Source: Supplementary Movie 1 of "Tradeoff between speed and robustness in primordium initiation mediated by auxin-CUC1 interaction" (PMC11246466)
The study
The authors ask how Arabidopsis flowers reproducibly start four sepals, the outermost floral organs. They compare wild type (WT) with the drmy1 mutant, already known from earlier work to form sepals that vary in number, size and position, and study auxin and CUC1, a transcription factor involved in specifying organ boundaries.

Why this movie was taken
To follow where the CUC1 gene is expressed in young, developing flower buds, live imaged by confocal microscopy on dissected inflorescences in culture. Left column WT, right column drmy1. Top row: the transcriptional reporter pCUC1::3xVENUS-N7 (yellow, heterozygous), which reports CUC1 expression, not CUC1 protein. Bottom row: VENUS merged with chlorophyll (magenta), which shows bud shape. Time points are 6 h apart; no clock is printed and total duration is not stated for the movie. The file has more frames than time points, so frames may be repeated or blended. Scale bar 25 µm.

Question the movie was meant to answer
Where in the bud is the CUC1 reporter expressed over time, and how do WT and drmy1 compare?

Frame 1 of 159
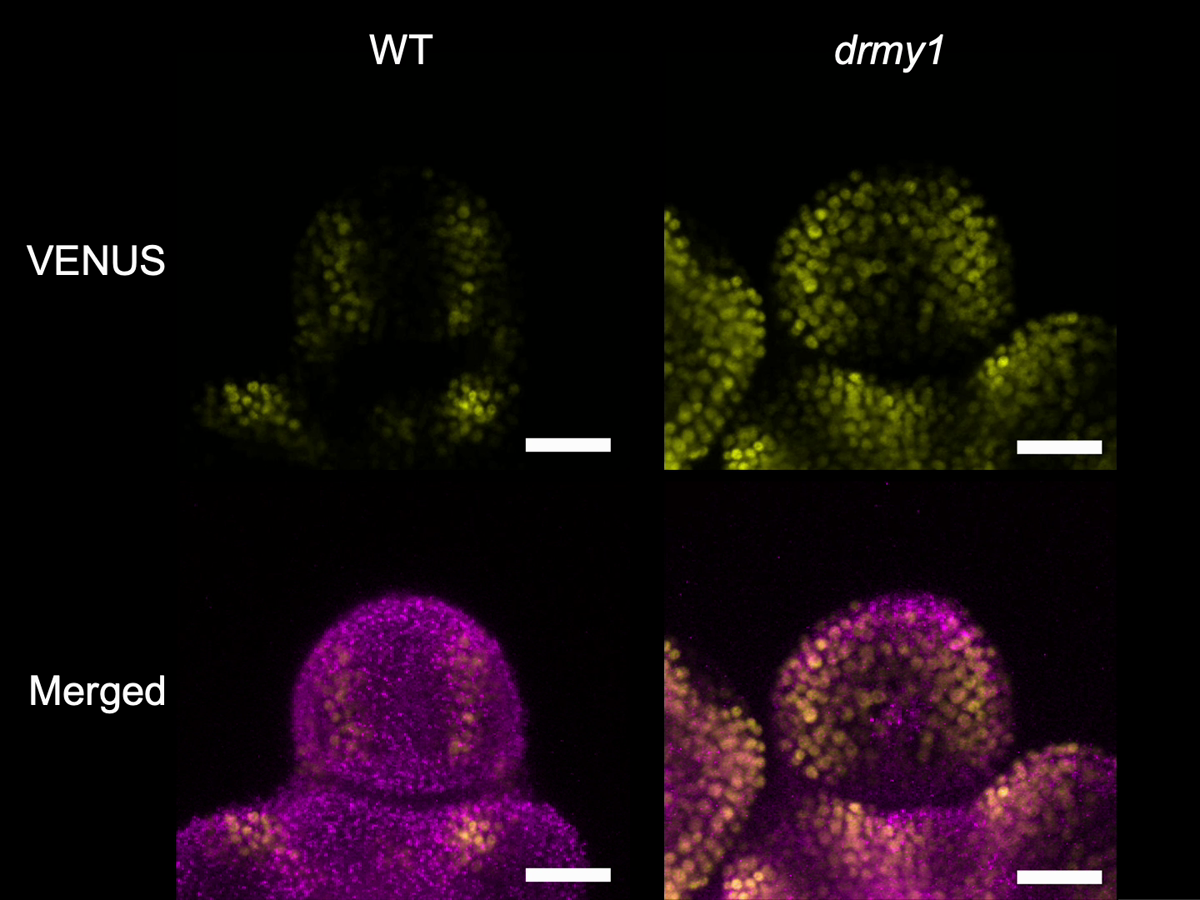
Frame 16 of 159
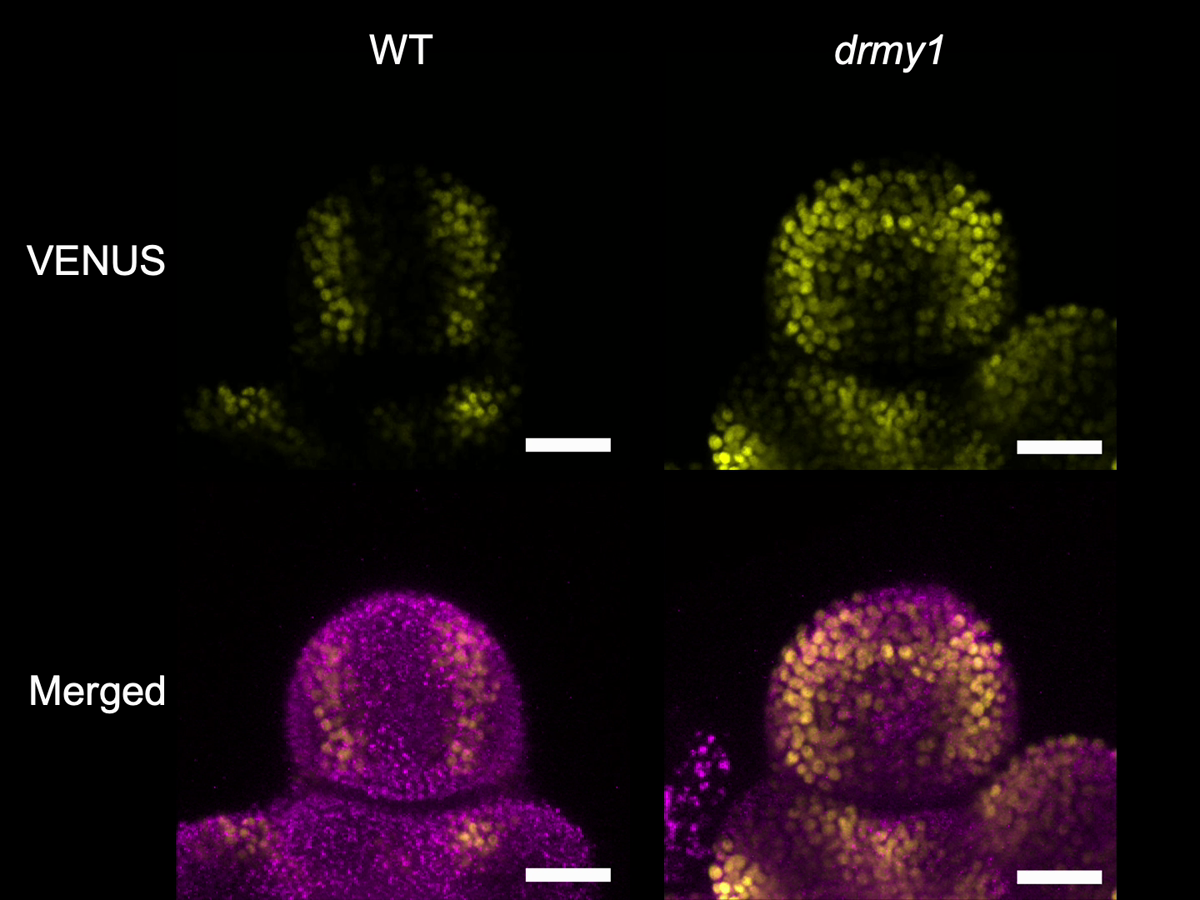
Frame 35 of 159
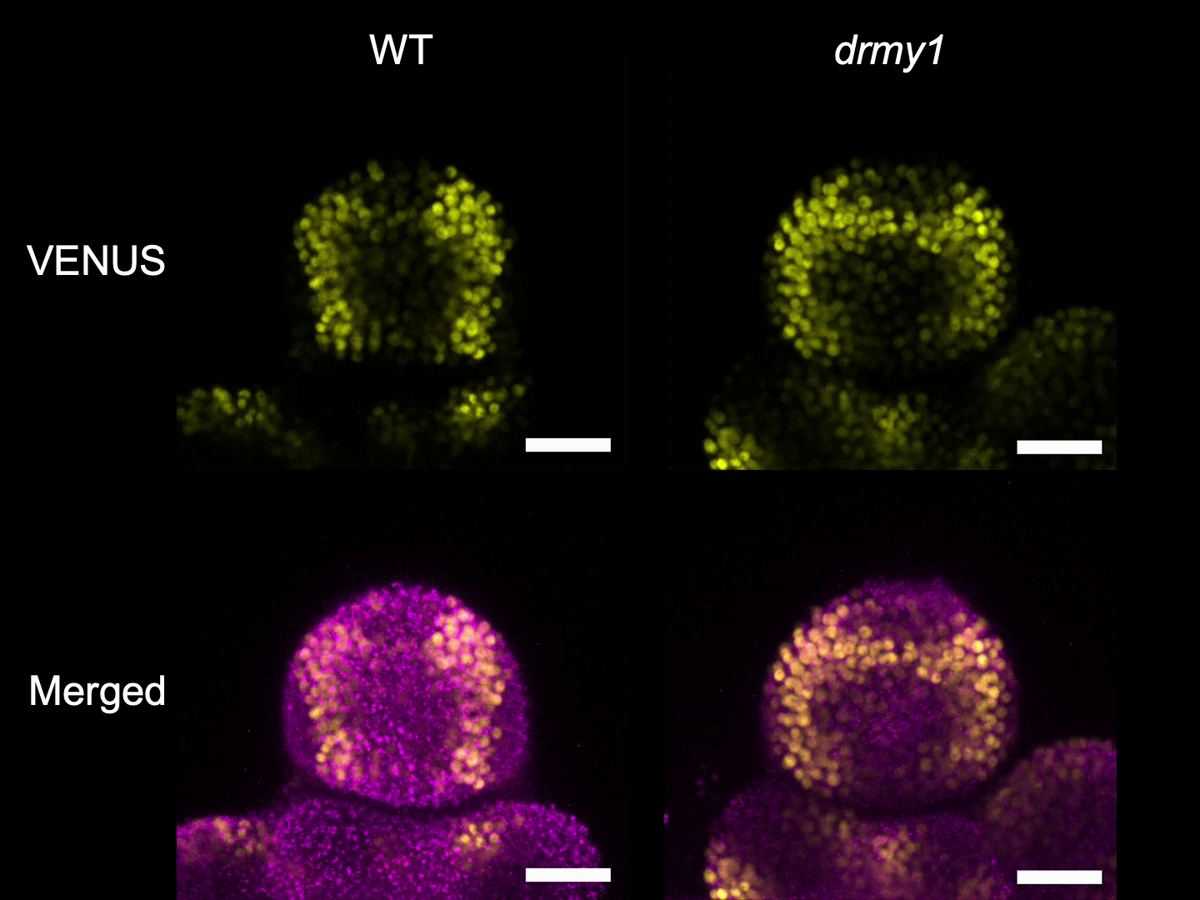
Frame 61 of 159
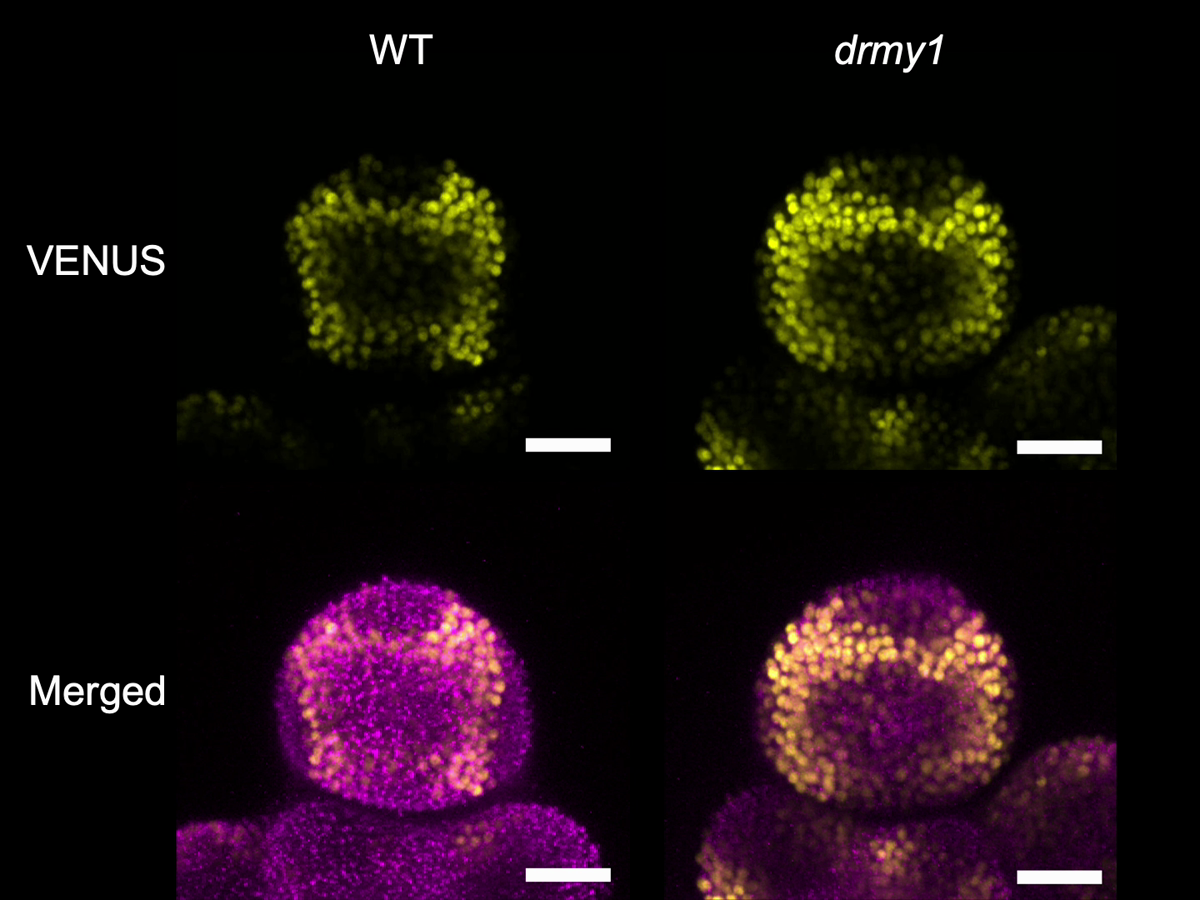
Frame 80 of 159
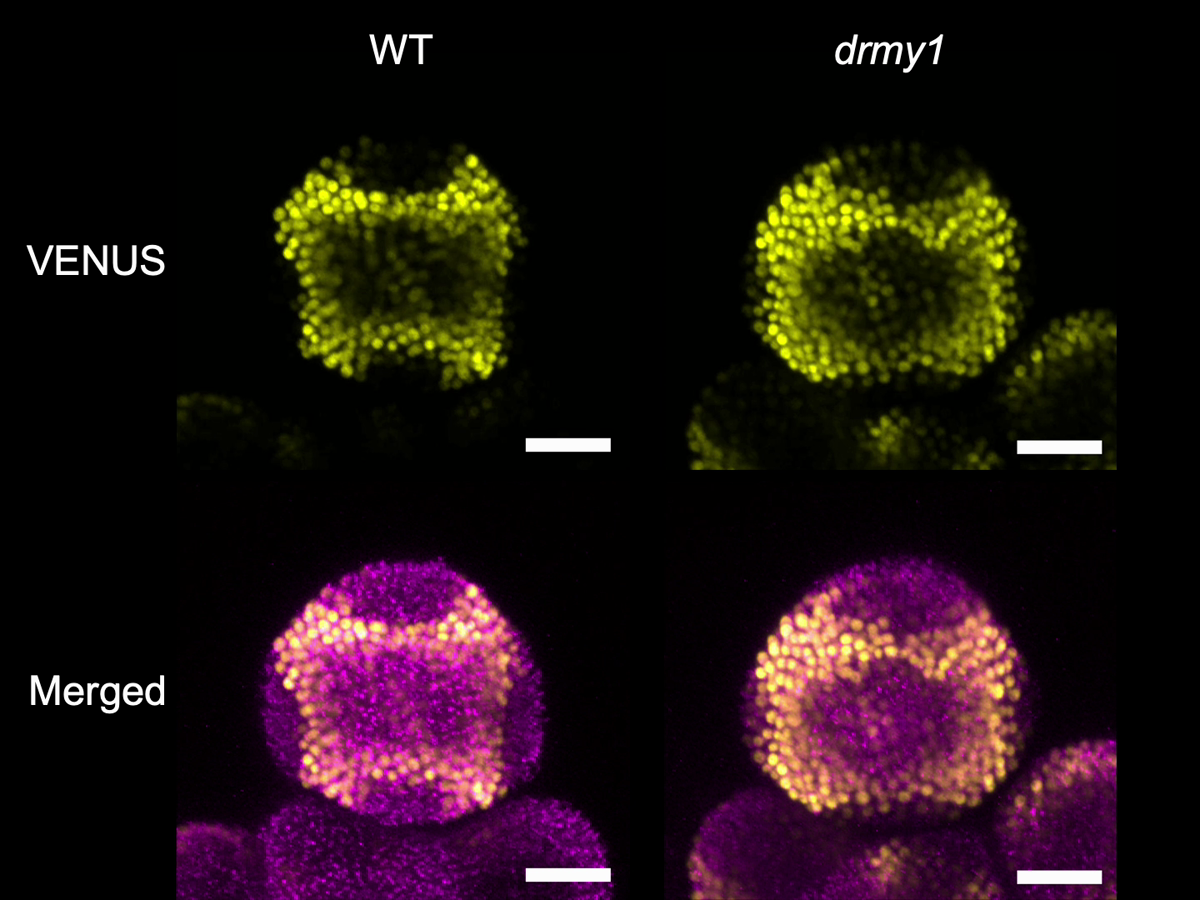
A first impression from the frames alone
WT four-fold pattern arises in two binary steps, and drmy1 takes them in the other order. Frames: the WT bud first has two CUC1-reporting stripes with lateral edges and centre already weak (1-31). Outer then inner bridges cut across and leave four corners (35-80). The drmy1 bud has an outer arc by frame 16, before WT has a clear bridge, but its lateral edges stay positive past frame 80. Inference: 'four' may come from subdividing along one axis and then the other, rather than from four peaks appearing together on a ring. A bud that skips the early lateral step would have no bilateral frame to guide the second step, which could let sepal number and position vary. The alternative is that the drmy1 bud was simply at a different stage at the start.

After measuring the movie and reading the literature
Flower buds mark side boundaries first, already reported
In both normal Arabidopsis buds shown, the boundary gene CUC1 makes stripes along the two sides before bars on the outer and inner faces, as the authors already state; the one comparable mutant bud also starts stronger at its sides, so a reversed order is not shown.

Arabidopsis makes four sepals from a young bud, and CUC1 marks the boundaries around them. The first reader proposed that WT reaches four in two binary steps, sides first and then outer and inner, and that drmy1 takes them in the other order. The reversed order is not shown, and the link from order to sepal number cannot be tested with these movies.

The WT order is real in 2 of 2 WT buds. In Movie 1, which holds ten time points, the outer ridge is 0.11 of the side stripes at first, 0.41 at the third time point and 1.25 at the fifth; the inner ridge lags, 0.07 to 1.03. The Movie 2 bud, with CUC1 protein, shows the same sequence after a broad start. These are three staggered events rather than two steps.

This is in the paper. Its text says CUC1 appears first in lateral boundaries, followed by outer and inner, and Fig. 1d,f mark it. It also gives the likely reason: auxin maxima form first in the lateral sepals, and auxin represses CUC1. Earlier work with other markers found sequential sepals, but with the outer sepal first.

In the one measured drmy1 bud the outer arc is strong early and side margins persist: margin/ridge 0.55 at frame 72, against 0.16 in WT. But its sides lead at the first time point too (outer/side 0.55). Whether the outer bridge is early relative to growth is unresolved. At equal bud width it matches WT (0.41 vs 0.55, 0.88 vs 0.97, 1.25 vs 1.22); by width times height the first-frame buds are about equal, and drmy1 is ahead, 0.55 against 0.11. Its bridge also sits nearer the centre and later weakens to 0.48. So a stage offset alone does not explain this bud. The paper describes expansion to the periphery from diffuse auxin. Two further drmy1 buds in Movie 2, by eye, show no clean two-stripe stage.

The idea that an early bilateral frame protects the number four is not supported. One CUC1-overexpressing bud shows clear lateral auxin maxima first and still adds extra maxima, so the frame is not sufficient. One drmy1 cuc1 bud resolves its sides and then makes four, which fits this idea and the authors' noise account equally.

Limits: one measured bud per genotype in the main movie, display values, projected curved surfaces and a foreshortened inner face. What is left is a possible side-selective defect in drmy1, needing many buds matched for size.

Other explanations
1. drmy1 reverses the order and so loses a bilateral frame: about 0.1. For: outer bridge early by area; outer edge/ridge 0.13 at frame 8 while side edges are 0.32; no clean two-stripe stage in 2 of 2 drmy1 buds of Movie 2. Against: sides lead the outer bridge at frame 8 in the measured bud; the outer margin is dim in WT from the start as well (2-3 display units at frames 8-24), so no outer clearing step is seen. Earlier drmy1 stages were not recorded in Movie 1.
2. An early bilateral stage secures the number four: about 0.1. For: 1 of 1 drmy1 cuc1 bud resolves lateral maxima and then outer and inner ones. Against: 1 of 1 5mCUC1 bud shows clear lateral maxima at -12 to 0 h and still adds extra maxima at 42-60 h, so it is not sufficient. Necessity is untested.
3. Pure stage difference explains all of drmy1: about 0.1. For: width match of the outer bridge. Against: area match, side margins, weak inner bridge, and bridge position.
4. Display, tilt or projection makes the order: about 0.05. Inner timing is weakest because that face is foreshortened.

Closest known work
PMC11246466 (source, opened) is nearest: same WT order for CUC1 and auxin, same drmy1 peripheral expansion. Left as new: nothing established; only the size-matched comparison, which is ambiguous.
PMC4071828 (opened, passages): sepal founder cells by DRNL are sequential (abaxial, two laterals, adaxial); lateral-first only in lfy and puchi, where bracts develop; DR5 in laterals late. Same: sepals not simultaneous. Differs: marker and WT order.
PMC3264561 (opened, passages): DR5 with abaxial/adaxial sepals first, laterals later at stage 3; transport model gives four sites. Differs: opposite order, later stage.
PMC12451245 (abstract only): CUC/auxin and variable petal number in Cardamine; different organ.

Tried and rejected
Polar profiles with a wrong panel offset were redone. The drmy1 outer ridge sat at the inner limit of the search window; widened in a check. Width matching seemed to remove the early outer bridge, but matching by width x height brings it back, so I withdraw the claim that bud size explains it. drmy1 buds in Movie 2 were judged by eye only. Not possible with these files: many size-matched buds, earlier drmy1 stages, order against final sepal number. Searches found no other report of CUC1 order in sepal boundaries; the earlier drmy1 papers were not retrieved.

